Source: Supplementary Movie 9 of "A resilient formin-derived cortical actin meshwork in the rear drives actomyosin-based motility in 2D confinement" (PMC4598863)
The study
The authors work with Dictyostelium discoideum amoebae and ask which actin-assembly and actin-binding proteins contribute to the cell cortex, the thin actin layer under the plasma membrane, and to migration. They knock out formin A (ForA), the IQGAP-related scaffold proteins IQGAP1 and IQGAP2, and the actin-bundling cortexillins (Ctx) I and II.

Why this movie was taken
It compares the mechanics of freely floating, non-adhering growth-phase cells by micropipette aspiration in PB buffer. A glass capillary (inner diameter about 3.4 µm) applies constant suction to a cell captured from suspension. Imaging is differential interference contrast, with no fluorescent marker. Columns, left to right: wild type (WT), forA-, iqgp1-/iqgp2- and ctx1-/ctx2- (double knockouts). Top row: 500 Pa; bottom row: 1250 Pa, WT and forA- only (the two black panels contain no recording). The pipette extends to the right in each panel. The clock is min:s, from 00:00 to 03:42, about 1 s per frame. Scale bar 20 µm.

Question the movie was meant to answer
How do cells of each genotype respond over time to constant suction, and does the response depend on the pressure?

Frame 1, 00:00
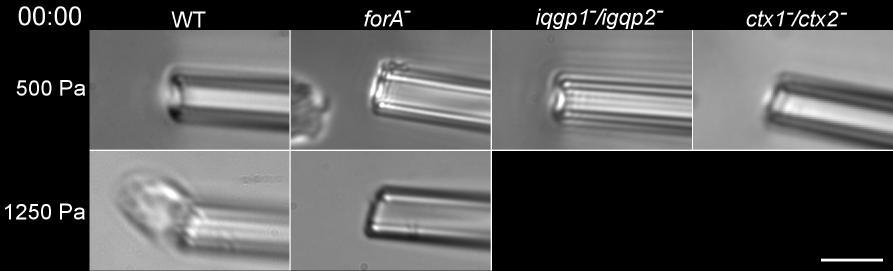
A Dictyostelium cell holds its shape with a thin actin cortex anchored beneath the plasma membrane. In other work, formins elongate unbranched actin filaments, cortexillins bundle them and link them to the membrane, IQGAP-related scaffolds form complexes with cortexillin (PMC3296274), and myosin II puts the network under tension. Because these cells float free, substrate adhesion cannot help them resist, so suction tests the cortex and its hold on the membrane directly. A capillary about 3.4 µm wide pulls on a small patch of surface. A stiff, contractile cortex should admit only a short tongue of cell and might pull it back, whereas a weak one should let the tongue lengthen, or let membrane peel off the cortex as a bleb. Losing ForA, both IQGAPs or both cortexillins asks which components provide that resistance, and 1250 Pa asks how much load WT and forA- cells can bear.

The experiment has barely begun. Only the WT cell at 1250 Pa touches a pipette: its granular, elongated body lies obliquely against the mouth, with no clear tongue inside. A forA- cell at 500 Pa floats nearby, uncaptured, and the other four mouths hold no recognisable cell. The cells may be captured at different times, so each response should be timed from its own contact.

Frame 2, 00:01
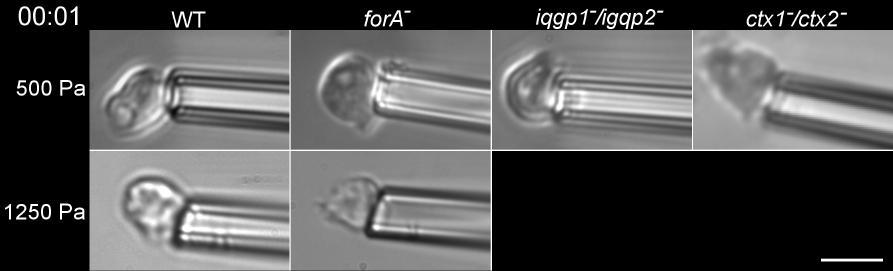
All six cells are now seated on their pipettes, and the cortex lacking IQGAP1 and IQGAP2 is already giving way. Five of the mouths were empty a second ago, so contact times agree to about a second and the clock is a fair common start. At 500 Pa the IQGAP-deficient cell has a tongue about 8 µm long, ending in a sharp transverse front. To enter that fast it must have met little resistance from cortical tension or from the viscosity of the cytoplasm.

The others have let in far less. The forA- cell at 1250 Pa shows a cap about 5 µm deep inside the mouth, and the curved bands at the WT mouth at 500 Pa probably include a shallow cap of about 3 µm, although refraction at the glass rim confuses them. No tongue is visible in forA- or ctx1-/ctx2- at 500 Pa, nor in WT at 1250 Pa, whose body has become rounder. The forA- cell at 1250 Pa carries small pointed projections on its free side, so it can still form surface protrusions without ForA. With one cell each, genotypes cannot yet be ranked.

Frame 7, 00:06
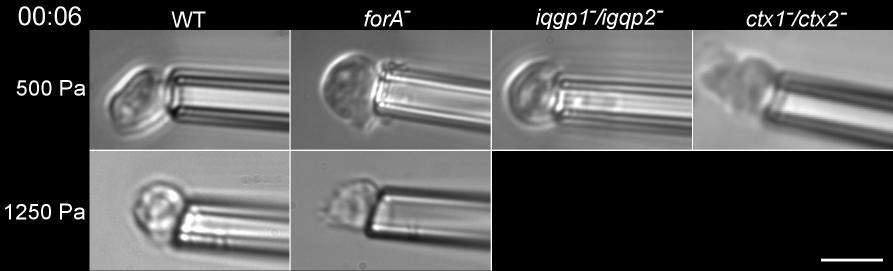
The cortex without IQGAP1 and IQGAP2 keeps yielding at 500 Pa. Its tongue lengthens from about 8 to 19 µm in five seconds, at 2–2.5 µm/s and beginning to slow. The front stays a clear transverse edge, and a refractile granule enters about 12 µm behind it at 00:05. The granular contents suggest cytoplasm flowing in behind a softened cortex, but the leading stretch is clearer, so membrane detached from cortex could form the tip. Losing the scaffolds probably weakens cortexillin's hold on cortical actin.

The forA- cell at 500 Pa has also let in a tongue, faint and about 8–9 µm long, while its outer body scarcely changes; WT at the same load shows only a cap of 3–4 µm. This forA- cell is therefore already softer than this WT cell. The ctx1-/ctx2- cell swings and reshapes against the mouth within a second, then mostly holds with a ragged free side; I see no clear tongue. At 1250 Pa the WT body loses about a quarter of its outline area, from intake or turning, while forA- keeps its projections and its short cap deepens slightly. One cell per condition cannot yet rank genotypes.

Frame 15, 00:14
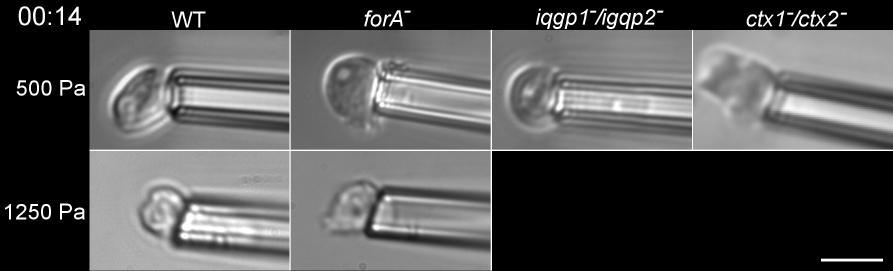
The WT cell at 1250 Pa gives way abruptly, then stops. From about 00:07 its tongue runs down the pipette at roughly 3 µm/s and reaches about 25 µm by 00:13, where it halts. The outer body shrinks toward the mouth over the same seconds, having lost about 40% of its outline area since contact, and its free side folds into a notch between two lobes, as if volume were drawn in faster than the surface could smooth. Once cortical tension was exceeded, cytoplasm and probably some detached membrane rushed in; rising tension in the smaller body, or a cortex rebuilt in the tongue, may have stopped it.

The IQGAP-deficient cell yields more smoothly under less load: its front advances from about 19 to 30 µm, slowing toward 1 µm/s, and the refractile granule follows at about 1.6 µm/s. WT at 500 Pa keeps a cap of 4–5 µm, so WT resistance depends on load. ForA- at 500 Pa holds its tongue near 9 µm; at 1250 Pa it changes little, with about 7 µm inside. The ctx1-/ctx2- cell keeps remodelling its ragged free side without a visible tongue.

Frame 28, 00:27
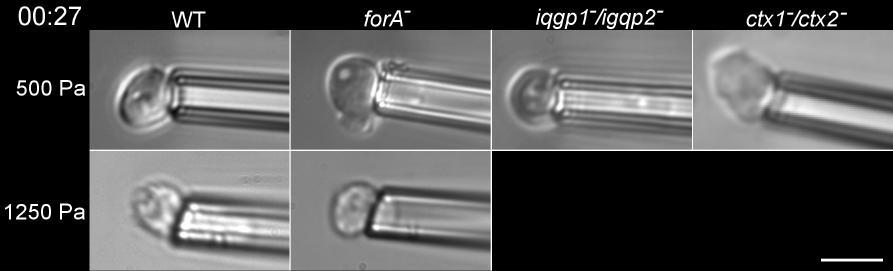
The WT cell at 1250 Pa stops suction without collapsing. Its tongue holds at about 25 µm until roughly 00:26 and then just starts to shorten, while the outer body regains size and reshapes its notch. Volume is therefore beginning to move back against the load. In other Dictyostelium work, myosin II gathers within about 15 s at cortex sucked into a capillary and has been proposed to help the cell escape (PMC3192770), so contraction of the stretched tongue is a likely cause here, though nothing in this movie reports myosin.

The cortex lacking both IQGAPs is still flowing, but more slowly. Its front advances from about 30 to 37 µm, easing from roughly 0.7 to 0.2 µm/s, with the refractile granule following 10–11 µm behind, so contents and front move together. Drag along the longer tongue or tension in the remaining body could slow it.

ForA- at 500 Pa lengthens its tongue from 9 to 12 µm, with a jump of 1–2 µm at 00:16, as its body narrows and a small lobe extends beside the mouth. At 1250 Pa, forA- withdraws its projections and becomes compact, its tongue still only 8–9 µm. WT at 500 Pa holds. The ctx1-/ctx2- cell closes its cleft, still without a clear tongue.

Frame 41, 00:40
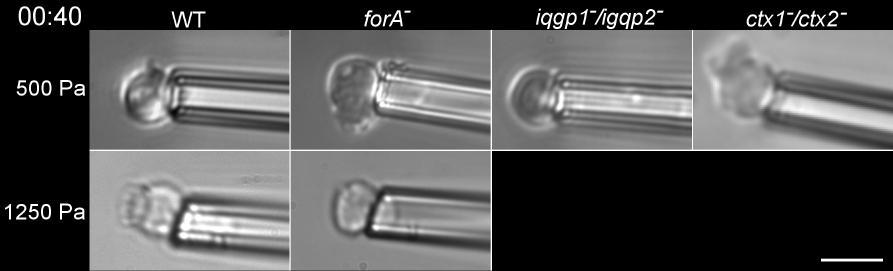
The WT cell at 1250 Pa pulls its tongue back out against the suction. The front retreats from about 24 to 18 µm at roughly 0.5 µm/s, the outer body grows by about a third in outline, and its free side extends about 4 µm as a folded lobe. Retraction of aspirated cytoplasm therefore feeds the body, while contraction in the tongue, probably by myosin II, and actin assembly at the free side could both contribute.

The IQGAP-deficient cell does not manage this. Its front still creeps from about 37 to 40 µm, although the refractile granule behind it halts and drifts about 2 µm back toward the mouth. Front and granule moving in opposite directions point to streaming inside the tongue rather than retraction of the tongue itself. Suction and tension are close to balance here, but not quite.

WT at 500 Pa rounds and becomes more compact while its cap deepens only to about 6 µm, so contraction or turning explains most of the change. ForA- at 500 Pa lets its tongue creep from 12 to 13 µm; at 1250 Pa it changes little. The ctx1-/ctx2- cell pushes out new knobbly projections on its free side, so its surface stays active without cortexillins.

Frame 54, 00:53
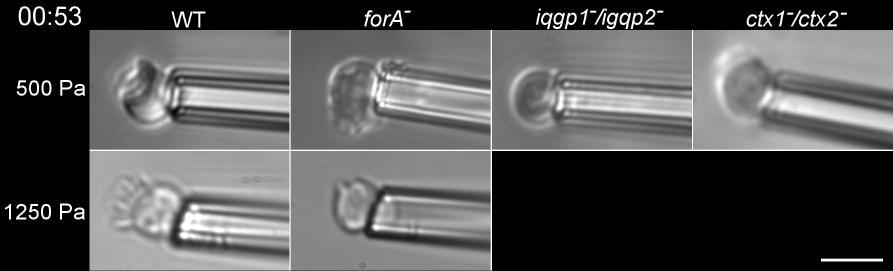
The WT cell at 1250 Pa goes on withdrawing its tongue, from about 18 to 9 µm at up to 0.8 µm/s, and its body swells back to the size it had at contact. At the same time its free lobe splits into a fan of finger-like projections, probably driven by actin polymerisation. This cell recovers its volume and keeps remodelling its surface under the higher load.

The IQGAP-deficient cell does the reverse. At 00:42 its granule and tongue front both vanish within one second, and granular texture then drifts deeper at about 0.2 µm/s. A sudden run of the front beyond view is possible; a refocus or a cut in the recording would look the same. Its outer body has shrunk slightly, so intake continues.

The ctx1-/ctx2- cell collapses its knobbly projections over about ten seconds, leaving a smooth, rounder outer part, while a bright cap no more than a few micrometres deep appears inside the mouth. Contraction of the remaining actomyosin and slight intake are both possible. WT at 500 Pa deepens a fold in its body. ForA- at 500 Pa keeps its tongue near 13 µm. At 1250 Pa it regrows a small pointed projection while its short tongue stays put.

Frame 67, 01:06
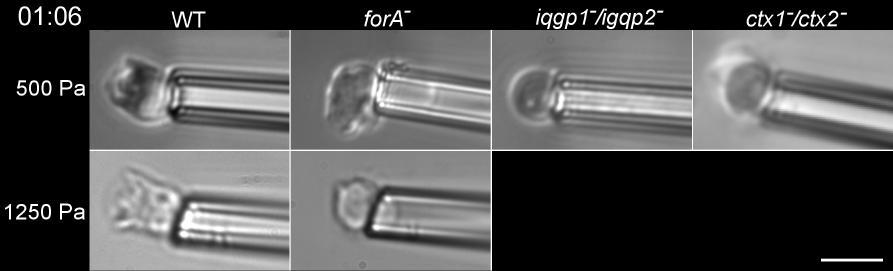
Both WT cells keep remodelling under load. At 1250 Pa the WT tongue finishes its withdrawal, from about 9 to 6 µm, so this cell has now pushed back nearly everything it lost. Its finger-like projections merge into a broader lobe with pointed corners and a concave edge between them, probably by renewed actin assembly and local retraction. A round body appears near its pipette mouth and becomes more distinct. It could be a filling contractile vacuole, but focus could also bring it out. At 500 Pa the WT cell closes its deep fold over about ten seconds and pushes its free side outward into an angular outline.

The forA- cell at 500 Pa yields in a jump. Its tongue front, uneven and nearly still at about 13 µm, leaps roughly 2.5 µm within one second at 01:02, becomes a flat transverse edge, and then holds near 16 µm. A jump that quick, with no matching change in the body, fits membrane tearing off the cortex as a bleb better than viscous creep. At 1250 Pa, forA- shortens its projection, with no sustained advance.

The IQGAP-deficient body shrinks very slightly as granules keep drifting inward. The ctx1-/ctx2- body stays rounded beside a blurred lobe.

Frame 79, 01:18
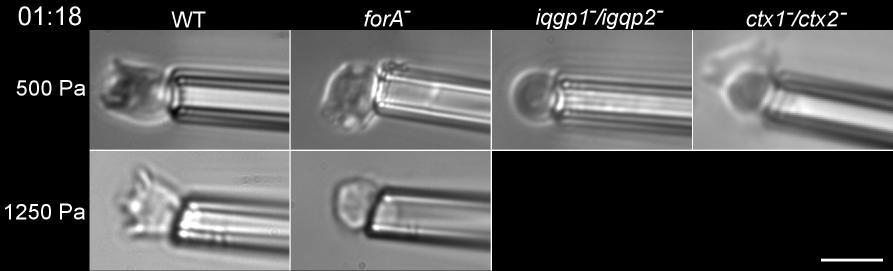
The two WT cells go on deforming their free surface while staying anchored at the mouth, with only short tongues of about 5–8 µm. At 1250 Pa, WT draws its broad lobe back about 2 µm and splits it into pointed projections again, consistent with local contraction alternating with actin-driven protrusion. The round body near its mouth stays distinct until about 01:12, fades and is gone by 01:16. A contractile vacuole emptying into the hypotonic buffer would explain this, though drifting out of focus would look similar. At 500 Pa, WT's granular cytoplasm shifts toward its free side, which spreads into two corners, so material is moving against the suction rather than into the pipette.

The ctx1-/ctx2- cell pushes out a larger, ragged lobe in the last few seconds, so protrusion persists without cortexillins. Meanwhile the cap inside its mouth deforms from about 01:15 and reaches roughly 5 µm, so its resistance may be starting to fail.

In forA- at 500 Pa the tongue front stays at about 16 µm, so its cortex balances the load for now. ForA- at 1250 Pa rounds up, losing its last point, without obvious further intake. The IQGAP-deficient body barely changes.

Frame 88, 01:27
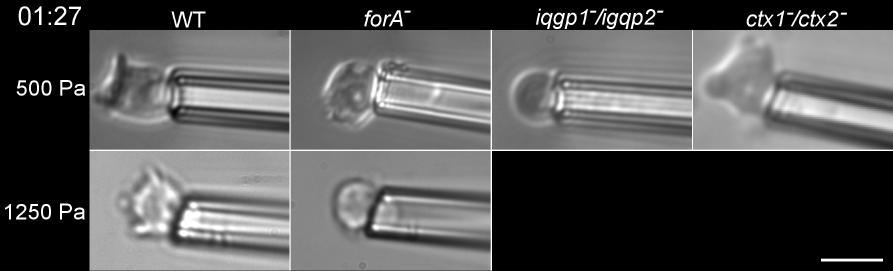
The ctx1-/ctx2- cortex gives way at 500 Pa after holding for over a minute. From about 01:20 a dark tongue front runs down its pipette, from 5–6 µm to about 19 µm by 01:27, at up to 2 µm/s. Its smooth, rounded part shrinks over the same seconds and loses its separate border by 01:24, so suction has probably taken in that part's cytoplasm. The ragged lobe becomes a broad, triangular body with blunt corners, so the free side keeps its shape while the mouth side drains. Delayed, fast entry suggests a local cortical break or membrane detachment rather than slow stretching, as expected if cortexillin helps bind the actin network together.

WT at 500 Pa raises a sharp, upright ridge along its free side over several seconds, probably an actin-driven ruffle. WT at 1250 Pa blunts some projections but keeps others. ForA- at 500 Pa holds its tongue front near 16 µm; at 1250 Pa it becomes nearly spherical, without resolved further intake. The IQGAP-deficient body shrinks slowly and granular texture fills its pipette, so this cell is still being drawn in.

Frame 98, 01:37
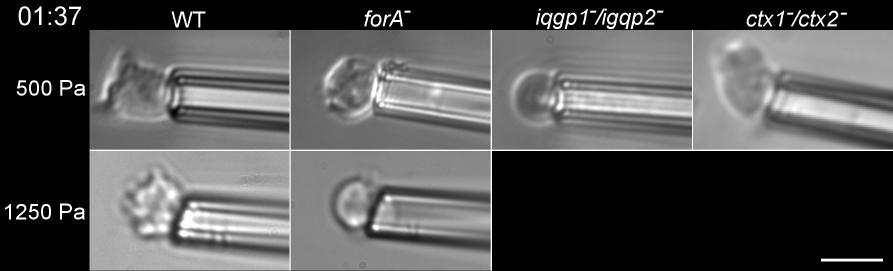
The ctx1-/ctx2- cell keeps being drawn in, then slows sharply. Its tongue front advances from about 19 to 26 µm, mostly before 01:34, and then moves at only about 0.2 µm/s. Meanwhile the cell pulls in the corner it had pushed away from the pipette: the tip retracts about 5 µm, mostly within the first five seconds, and the triangular body becomes an oval lying across the mouth. Because tip and tongue move together, suction taking up slack is a simple cause, with myosin II contraction and disassembly of the actin supporting the corner as likely helpers. Rising tension in the rounder body, or a cortex rebuilt in the tongue, may have stopped the run.

Both WT cells keep reshaping while holding at the mouth. At 500 Pa the upright ridge loses its sharpness and its base spreads outward into a point, as expected if a ruffle folds and spreads. At 1250 Pa the longer projections shorten into a crown of small knobs.

ForA- at 500 Pa briefly bulges on its free side, but its tongue front stays put, which supports a balance with the load. ForA- at 1250 Pa and the IQGAP-deficient cell scarcely change.

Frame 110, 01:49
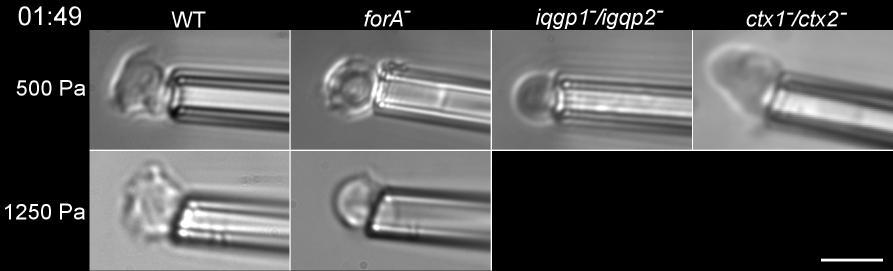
The forA- cell at 500 Pa yields again, in one more jump. Its tongue front stays near 17 µm until 01:42, leaps about 2 µm within a second at 01:43, sharpens into a clear transverse line and then hardly moves. Holding and jumping suggest repeated membrane detachment from the cortex, each arrested as a new cortex or higher tension takes the load, rather than continuous creep. The outer body changes only modestly, and a round internal compartment comes into view, possibly a vacuole or the nucleus.

WT at 500 Pa withdraws its outward point and bends its ruffle over into a smooth dome, while internal folds appear. Local contraction and ruffle turnover explain this better than collapse into the pipette. At 1250 Pa, WT merges several knobs and extends a lobe along the free side, so it still protrudes under load.

The ctx1-/ctx2- cell extends a blunt lobe about 3 µm away from the mouth while its tongue front creeps only from 26 to 28 µm. It can therefore protrude again once the inflow has nearly stopped. ForA- at 1250 Pa and the IQGAP-deficient body show no sustained change.

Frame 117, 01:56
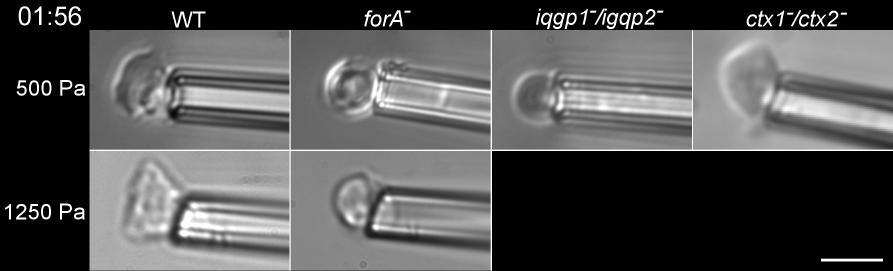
The WT cell at 1250 Pa yields a second time, in steps. At 01:54 its tongue front jumps from about 6 to 10 µm within a second, and at 01:56 it jumps again to nearly 13 µm. Such sudden steps fit membrane peeling from the cortex as blebs. On its free side this cell meanwhile merges its knobs into a straight-edged triangular lobe with a pointed tip, whose edge probably spreads as a sheet between actin-rich corners, so protrusion continues while the mouth side gives.

The ctx1-/ctx2- tongue also starts a second run at about 01:54, from 28 to 34 µm at roughly 1.5 µm/s, as the body withdraws the lobe it had just extended by 3–4 µm. Slack from that lobe probably feeds the tongue.

At 500 Pa, WT moves its granular cytoplasm away from the mouth: over about five seconds the granular boundary draws back and a smooth, clearer zone opens between it and the glass, while the ruffle stays raised. Contraction of the inner cortex leaving a thin neck or hyaline bleb would explain this; turning is possible. ForA- at 500 Pa rounds up while its front advances under 1 µm. ForA- at 1250 Pa and the IQGAP-deficient cell barely change.

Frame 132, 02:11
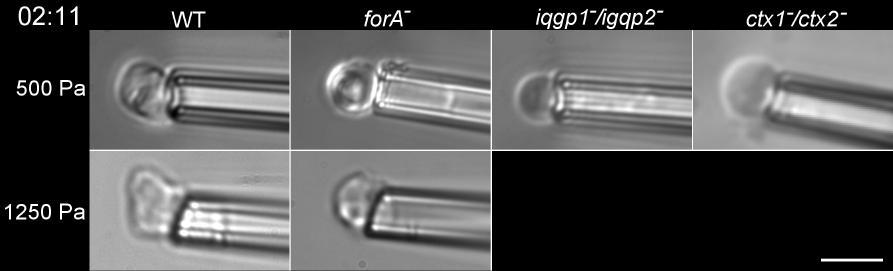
The ctx1-/ctx2- cell continues to lose volume into the pipette. Its tongue front slows again but passes about 38 µm and leaves view near 02:06, while the body loses its corners over the 15 seconds and ends as a smaller, smooth, rounded cap centred on the mouth. Suction has probably used up the spare surface that formed the lobes, and the remaining cortical tension rounds what is left.

WT at 1250 Pa takes one more step, its front jumping from about 13 to 15 µm at 02:02 and then stopping. It keeps its sheet-like lobe at first, then narrows and smooths it around a concave edge, consistent with partial retraction and with volume drawn into the tongue.

The forA- cell at 500 Pa advances its front from about 20 to 22 µm, by a small jump near 02:01 followed by creep, so its lengthening mixes sudden and slow movement. The IQGAP-deficient body shortens by perhaps 1 µm as granules drift inward.

WT at 500 Pa folds its ruffle down and rounds up, its granular cytoplasm again reaching the mouth. The clear zone was therefore temporary, and no lasting neck formed. ForA- at 1250 Pa changes little.

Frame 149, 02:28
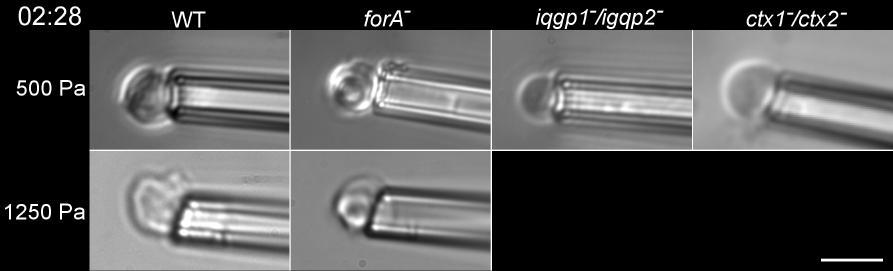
The WT cell at 500 Pa lets in more of itself, then stops the advance. Its short tongue starts to deepen about 02:13, jumps at 02:18 and reaches about 12 µm by 02:25, twice its earlier length. Meanwhile a diagonal internal boundary sweeps toward the free margin, granular cytoplasm fills the clear region behind it, and a crisp crescent-shaped rim remains under a nearly unchanged outline. Most likely the folded ruffle collapses onto the body, and its spare membrane may supply the longer tongue. A brief membrane detachment at the mouth would explain the jump.

WT at 1250 Pa holds its tongue at about 14–15 µm, grows a small knob beside the pipette rim from about 02:17 and keeps it; local actin assembly probably drives this under load.

ForA- at 500 Pa makes a small jump of about 1 µm at 02:14 and then stays near 23 µm. At 1250 Pa its contents gather into a compact, refractile part beside a paler cap, without clear intake. The ctx1-/ctx2- body stays round and shrinks slightly. The IQGAP-deficient body also shrinks slightly, with granules moving deeper in its pipette.

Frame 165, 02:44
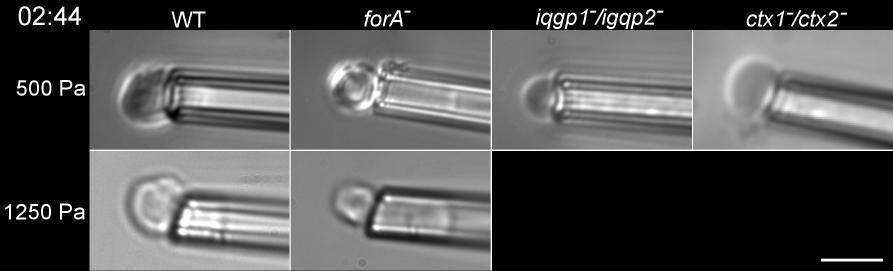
The forA- cell at 1250 Pa gives way abruptly after holding for over two and a half minutes. Its short tongue stays still until about 02:34, then the front runs roughly 19 µm deeper by 02:41, peaking near 3 µm/s before almost stopping. The paler cap collapses and the outer body shrinks over the same seconds, and granules appear inside the tongue, so cytoplasm is flowing in with the membrane. A local cortical break or membrane detachment, followed by rapid inflow, fits this better than the stepwise lengthening at 500 Pa. Increased tension in what remains, or a new cortex, may now be halting it. The earlier long hold was therefore delayed failure in waiting, not lasting resistance.

ForA- at 500 Pa keeps its front near 23 µm. WT at 500 Pa raises a corner and rounds it off again, with its 12 µm tongue steady until the last few seconds. WT at 1250 Pa absorbs its rim knob into a rounder body and begins to withdraw its tongue, from about 14 to 12 µm, so it again moves volume against the load. The IQGAP-deficient body shortens by about 1 µm. In ctx1-/ctx2- a granule drifts several micrometres deeper inside the pipette, so slow inflow continues.

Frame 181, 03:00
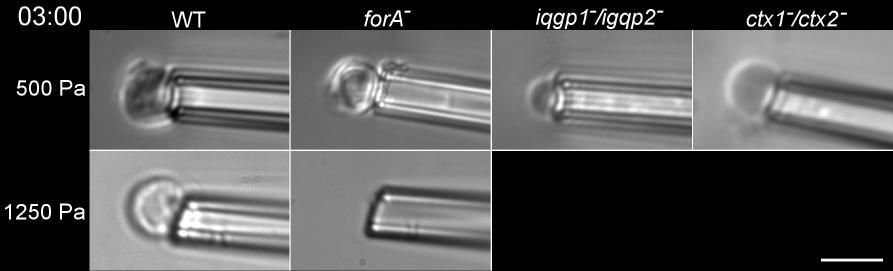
The forA- cell at 1250 Pa fails completely. Within three seconds of 02:44 its remaining body vanishes from the mouth, and the pipette then shows neither body nor tongue front, so the whole cell was most likely drawn down the capillary; a rupture with rapid clearance is possible. I was wrong to suggest that rising tension or a new cortex was halting the inflow: the pause was brief. Once the weakened cortex gave way, its remaining tension could not hold the cell outside.

WT under the same load does the opposite. It withdraws its tongue from about 12 to 7 µm and rounds up, while a dark internal spot develops near the mouth, perhaps a vacuole or rearranged granules. Contraction of the aspirated cortex probably drives this second recovery. WT at 500 Pa also shortens its tongue, by 1–2 µm, and raises its free margin beside the pipette, probably by new actin-driven ruffling.

ForA- at 500 Pa reshapes its internal compartment and starts to retract, its front backing from about 23.5 to 21.5 µm, so a cortex without ForA can still pull against this load. The IQGAP-deficient body shrinks by about 2 µm. The ctx1-/ctx2- body stays round.

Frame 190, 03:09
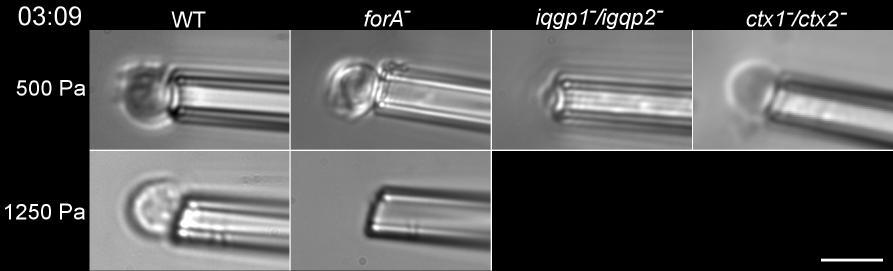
Two mutants diverge at 500 Pa. The IQGAP-deficient cell is losing its body into the pipette: slow shortening until about 03:04 gives way to faster loss, and the body becomes a small pointed remnant by 03:08 and a thin cap by 03:09, roughly 3–4 µm shorter than at 03:00. Brighter granular material inside the capillary supports inflow of cytoplasm, although the tongue front is beyond view. As the outer body shrinks, its curvature rises but the surface left to resist becomes small, so inflow can accelerate even without a new cortical break once the body nears the size of the mouth.

The forA- cell instead pulls its tongue back, from about 21 to 16 µm, at up to 1 µm/s, and its outer body enlarges slightly while its internal compartment deforms. Without ForA, enough contractility remains, probably from myosin II, to overcome this load for a time.

The WT cell at 500 Pa turns its raised free margin into a row of small knobs, probably renewed actin-driven ruffling, while its tongue keeps shortening slowly. WT at 1250 Pa keeps its round body, with under 7 µm left inside, and loses its dark spot, so that feature was transient. The ctx1-/ctx2- body holds.

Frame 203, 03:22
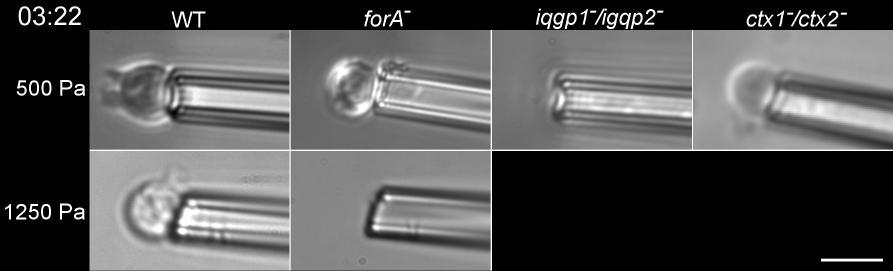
The IQGAP-deficient cell completes its collapse at 500 Pa. Its last thin cap flattens into the mouth by about 03:13, and from about 03:16 its rear edge can be seen inside the capillary, moving about 1.7 µm/s with granular material ahead of it and about 10 µm deep by 03:22. The whole cell was therefore drawn in rather than lost to the buffer. Without both scaffolds, the cortex eventually fails at a load that this WT cell withstands, probably because cortexillin-dependent crosslinking is weakened.

The forA- cell at 500 Pa continues to withdraw its tongue, from about 16 to 11 µm, and then stops near 03:19, having recovered half of the tongue's greatest length. Its body rounds slightly and its internal compartment becomes less distinct.

The WT cells continue to build protrusions against suction. At 500 Pa, the small knobs merge over about ten seconds into a blunt, two-cornered lobe extending away from the pipette, while the tongue shortens further. At 1250 Pa, WT pushes out a new projection beside the rim from about 03:16, which becomes forked by 03:22. Both probably reflect local actin assembly, with the rest of the cortex holding the body's volume. The ctx1-/ctx2- body changes little.

